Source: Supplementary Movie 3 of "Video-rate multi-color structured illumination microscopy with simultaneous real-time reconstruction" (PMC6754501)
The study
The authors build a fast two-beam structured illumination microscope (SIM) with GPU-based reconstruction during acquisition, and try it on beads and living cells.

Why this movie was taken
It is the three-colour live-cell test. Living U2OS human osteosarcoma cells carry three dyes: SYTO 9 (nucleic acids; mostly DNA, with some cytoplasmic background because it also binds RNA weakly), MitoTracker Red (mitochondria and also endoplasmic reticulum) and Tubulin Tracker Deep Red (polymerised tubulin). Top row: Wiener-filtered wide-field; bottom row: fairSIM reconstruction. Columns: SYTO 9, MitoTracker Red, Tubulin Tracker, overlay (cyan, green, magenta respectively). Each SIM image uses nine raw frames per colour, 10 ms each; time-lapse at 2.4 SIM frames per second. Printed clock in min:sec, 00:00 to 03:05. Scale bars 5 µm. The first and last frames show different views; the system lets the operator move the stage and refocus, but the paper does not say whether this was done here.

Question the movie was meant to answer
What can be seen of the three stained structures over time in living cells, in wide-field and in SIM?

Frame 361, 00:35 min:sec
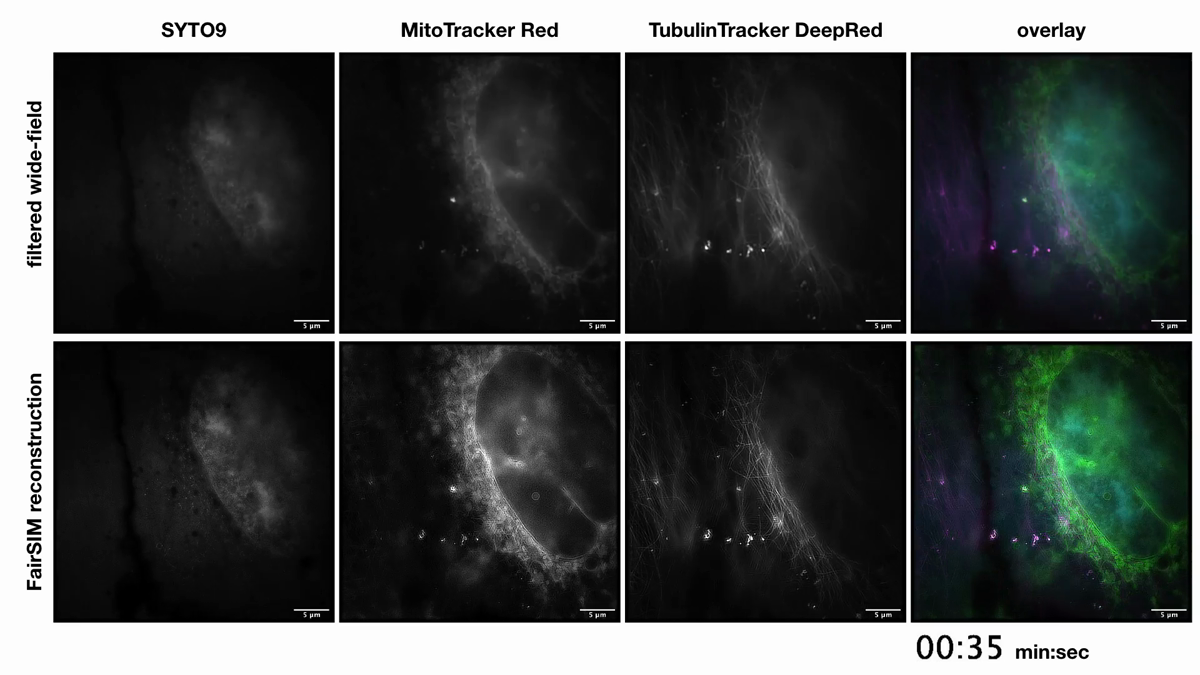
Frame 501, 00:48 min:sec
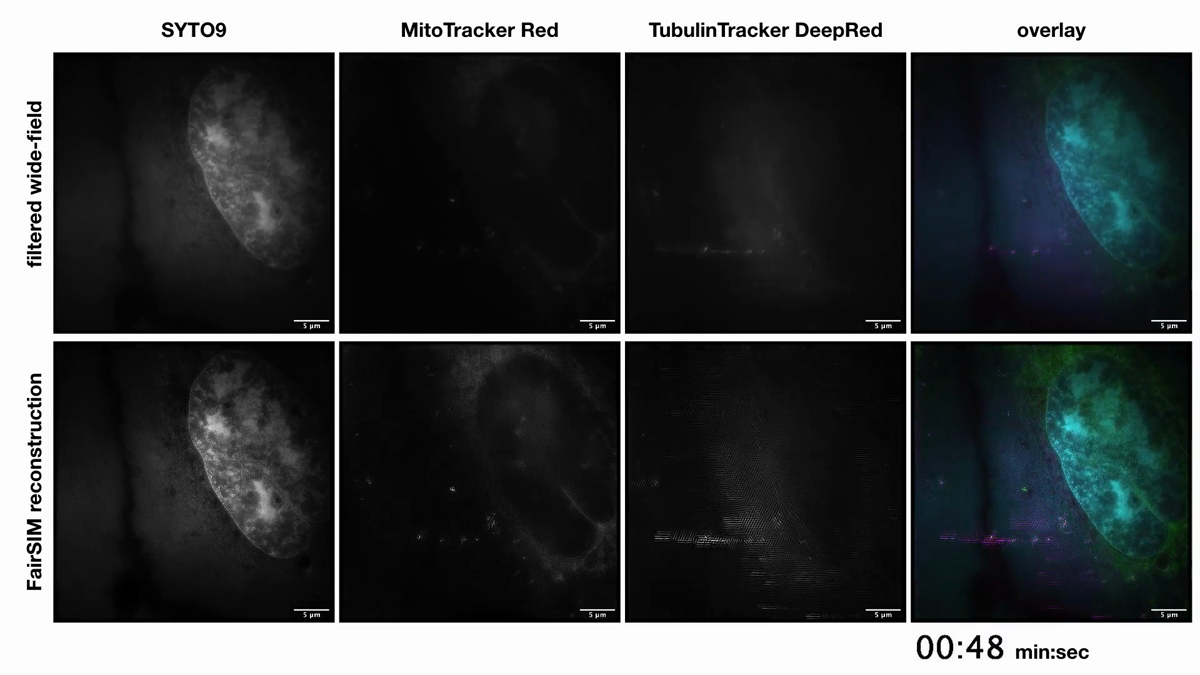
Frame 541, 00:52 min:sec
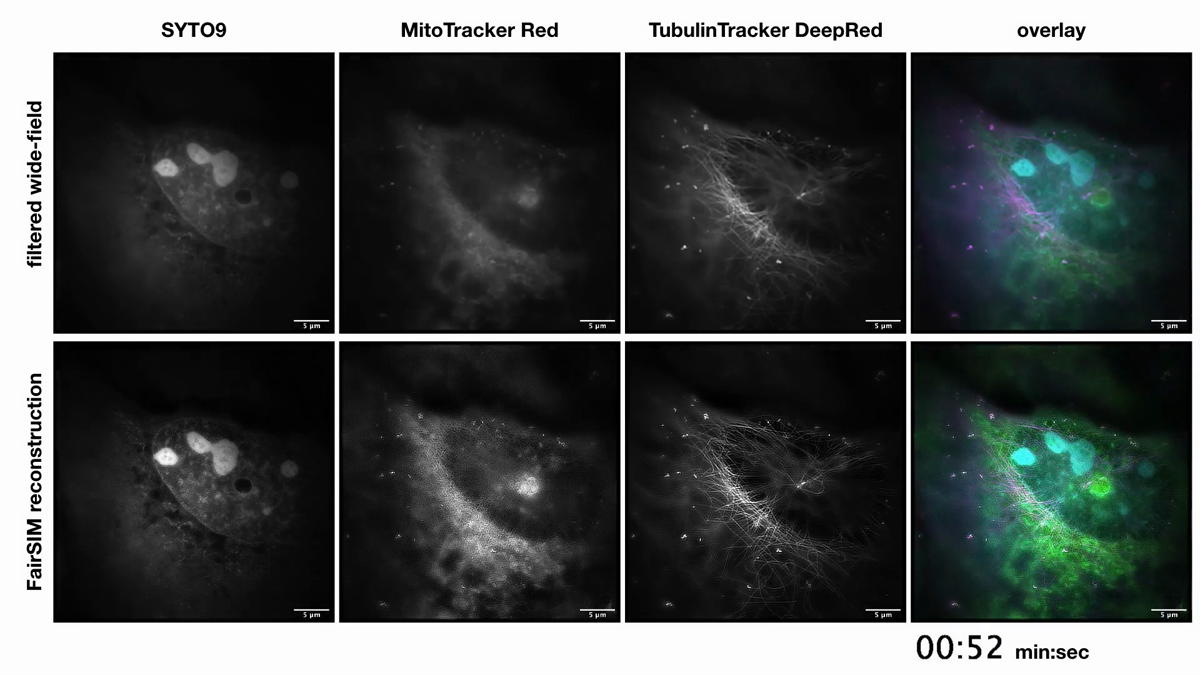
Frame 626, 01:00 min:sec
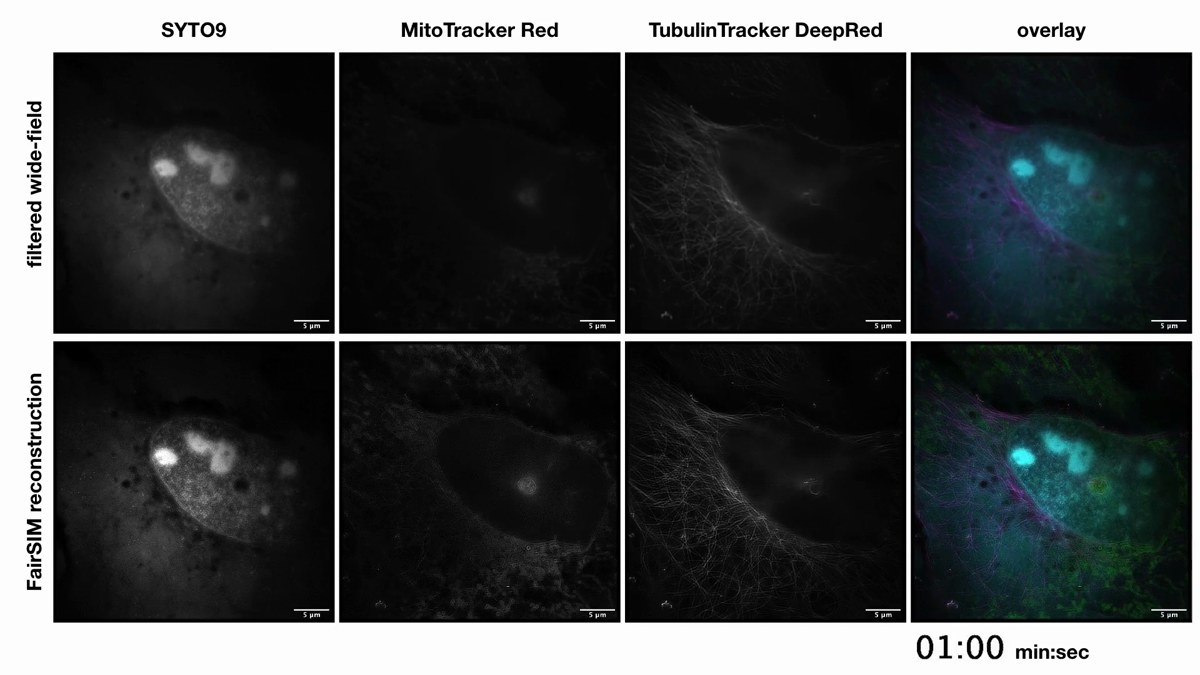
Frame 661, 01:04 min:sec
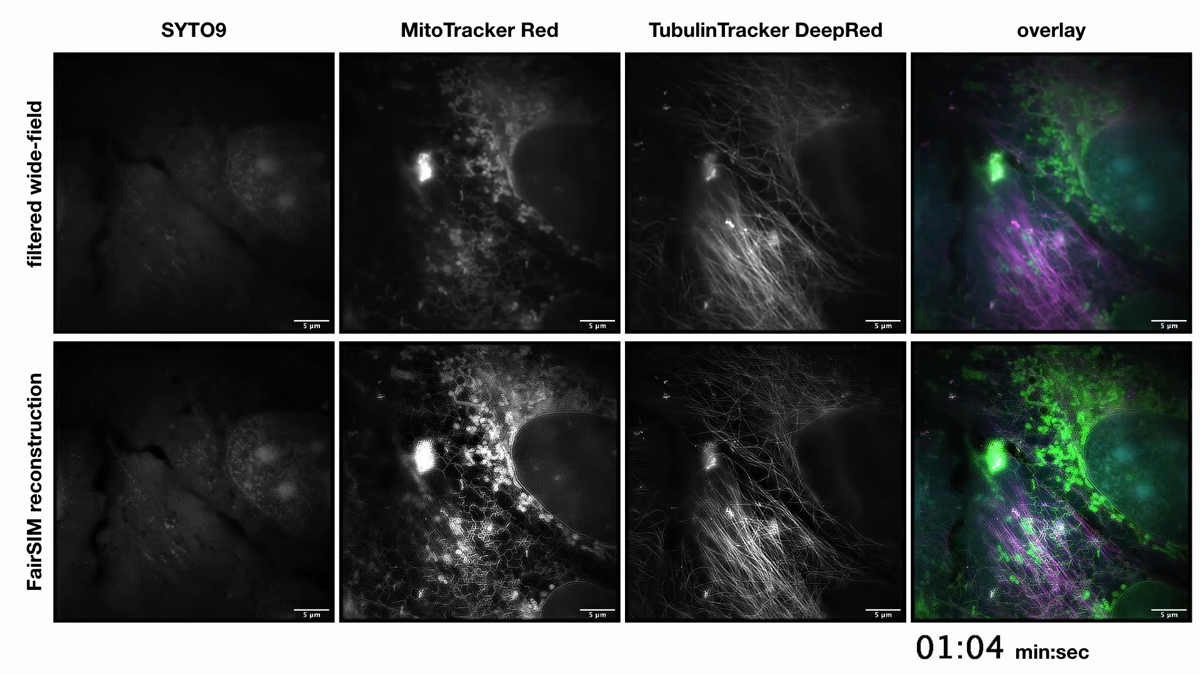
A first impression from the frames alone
Membrane-rich body enclosed in a nuclear pocket. Seen: a round SYTO 9 void coincides with a MitoTracker-bright body, ring-like in SIM, that stays in place through a focal change and when the stage moves. It persists across depth, so a membrane merely lying above or below the nucleus is less likely. Inference: cytoplasm with ER or mitochondria occupies a deep invagination or a doughnut-like nuclear hole. Known: U2OS nuclei are often irregular, so it may be an incidental shape defect.

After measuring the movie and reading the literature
Membrane-filled nuclear pocket beside a microtubule hub
In one living cancer cell (1 of 11 nuclear views measured) the nucleus has a round 2-micrometre hole in its nucleic-acid stain, filled with membrane-dye-bright material, next to a point where microtubules converge and with a curved microtubule at its edge.

What is untested comes first: there is no z-stack and no lamina, centrosome or organelle-specific marker, so depth, contents and cause cannot be decided.

What is seen: one nucleus (1 of 11 nuclear views, some of the same cell) has a hole about 2 µm across in its nucleic-acid stain, filled with material bright in MitoTracker Red. SYTO 9 inside is half of the surround in wide-field and about a quarter in SIM; MitoTracker is two to three times the surround. It keeps its distance to a nucleolus (about 82 px) while the stage moves and focus changes, so it belongs to the cell.

Two details of the first reading change. The body is a filled, lumpy disc, not a simple ring. And it is not ordinary cytoplasm: the hole is darker in SYTO 9 than nearby cytoplasm (22 against 26-45). CMXRos here labels mitochondria and ER, so the dye cannot name it.

The tubulin channel, not used in the first reading, adds a clue. Microtubules converge about 1.8 µm from the hole, and a curved microtubule runs along its border at both foci, visible in wide-field too. As a closed circle it is weak: an objective ring score beat all random sites in 1 of 10 tests.

I infer a nuclear pocket or deep dent beside the centrosome, packed with organelle (about 65%). The main rival is one large endosome, vacuole or multilamellar body denting the nucleus (24%). Membrane overlying an intact nucleus is unlikely, as it would not halve the wide-field signal; but a bright fold in another nucleus shows no SYTO loss (1.12), so membrane brightness alone proves nothing.

A second nucleus, at 00:35-00:48, has a smaller MitoTracker ring, radius 0.4 µm, on a SYTO dip of 0.50-0.60; it fades with defocus and returns. This looks like a membrane-lined tube, so envelope invaginations probably occur in this culture. It has no tubulin enrichment, so tubulin is found in 1 of 2, and no microtubule mechanism is claimed. Supplementary Movie 1 shows ER-positive branches and rings within nuclear outlines but lacks DNA and tubulin dyes; Movie 2 cannot test it.

The paper does not report it; Fig. 6 shows another field. The class is known: type II nucleoplasmic reticulum and nuclear pockets contain cytoplasm and microtubules, occur in tumour cells and can lie by the centrosome; ER and late endosomes occupy them, mitochondria excluded in one study; microtubules help produce invaginations after PARP inhibition; doughnut nuclei have been linked to a centrosome-separation defect. What remains is one well-seen example.

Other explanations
1. A large endosome/lysosome, vacuole or multilamellar body by the centrosome pressing a shallow dent into the nucleus: about 24%. FOR: round, SYTO-dark, darker than cytoplasm, filled profile; late endosomes enter invaginations; clustered round SYTO-dark bodies indent another nucleus at 02:55 (frame 1797). AGAINST: other deep cytoplasmic SYTO holes have SIM MitoTracker ratios of only about 1.1-1.8 versus 2.4-2.7 here. It shades into the best explanation.
2. Membrane merely above or below an intact nucleus: about 5%. FOR: a bright fold in another nucleus shows no SYTO dip (1.12), so MitoTracker brightness alone proves no pocket. AGAINST: here wide-field SYTO is halved at two foci.
3. True doughnut nucleus with a through-hole: about 5%. Doughnut nuclei are linked to a centrosome-separation defect. Needs z data.
4. Bleed-through, SIM artefact or dirt: about 1%. AGAINST: opposite SYTO and MitoTracker contrast; present in wide-field; moves with the cell; in-body MitoTracker-tubulin correlation only -0.02 to 0.38.

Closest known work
Nearest: PMC9243388 (opened), review of nucleoplasmic reticulum. Same: double-membrane invaginations and 'nuclear pockets' with cytoplasmic core, microtubules in the core, centrosome-adjacent invaginations (granulocytic cells), many tumour lines, live-cell evidence. Left as new: only the live three-colour view of one U2OS pocket with a dense MitoTracker-positive plug and a curved microtubule.
PMC5362417 (opened): late endosomes in nuclear invaginations with ER marker; mitochondria excluded. Differs: other cells; no microtubule result in the passages read.
PMC12174318 (opened): microtubule-dependent invaginations, including vertical ones, in MEFs. Differs: BRCA1 loss plus PARP inhibition; no membrane plug described.
PMC8307450 (opened): doughnut nuclei after farnesyltransferase inhibition, citing Verstraeten 2011 (not opened).
PMC6929123 (opened): type I/II definitions, endometrial cells. PMC5287099 could not be opened.

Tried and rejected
Ring-shaped body: profile filled. Ordinary cytoplasm as filling: void darker than cytoplasm. Closed tubulin ring: best score in 1 of 10 tests only. Tubulin as a general feature of pockets: absent from the second one. Every MitoTracker-bright fold as a chromatin gap: fold at 441 has SYTO 1.12. Automatic nuclear masks merged nuclei with cytoplasm; hand-set ellipses used instead, approximate, and views may repeat a cell (61/181 do). Detector criterion SYTO < 0.5 and MitoTracker > 2 finds the known pocket at 561 and nothing else; it misses the smaller ring, so it counts only large filled pockets. SYTO/MitoTracker outline registration failed in 3 of 5 frames. Bleaching: pocket MitoTracker WF 85 to 31, perinuclear patch 69 to 17; not interpreted, focus and background differ. Movie 2 cannot test it. Frames 601/605 are near-duplicates.

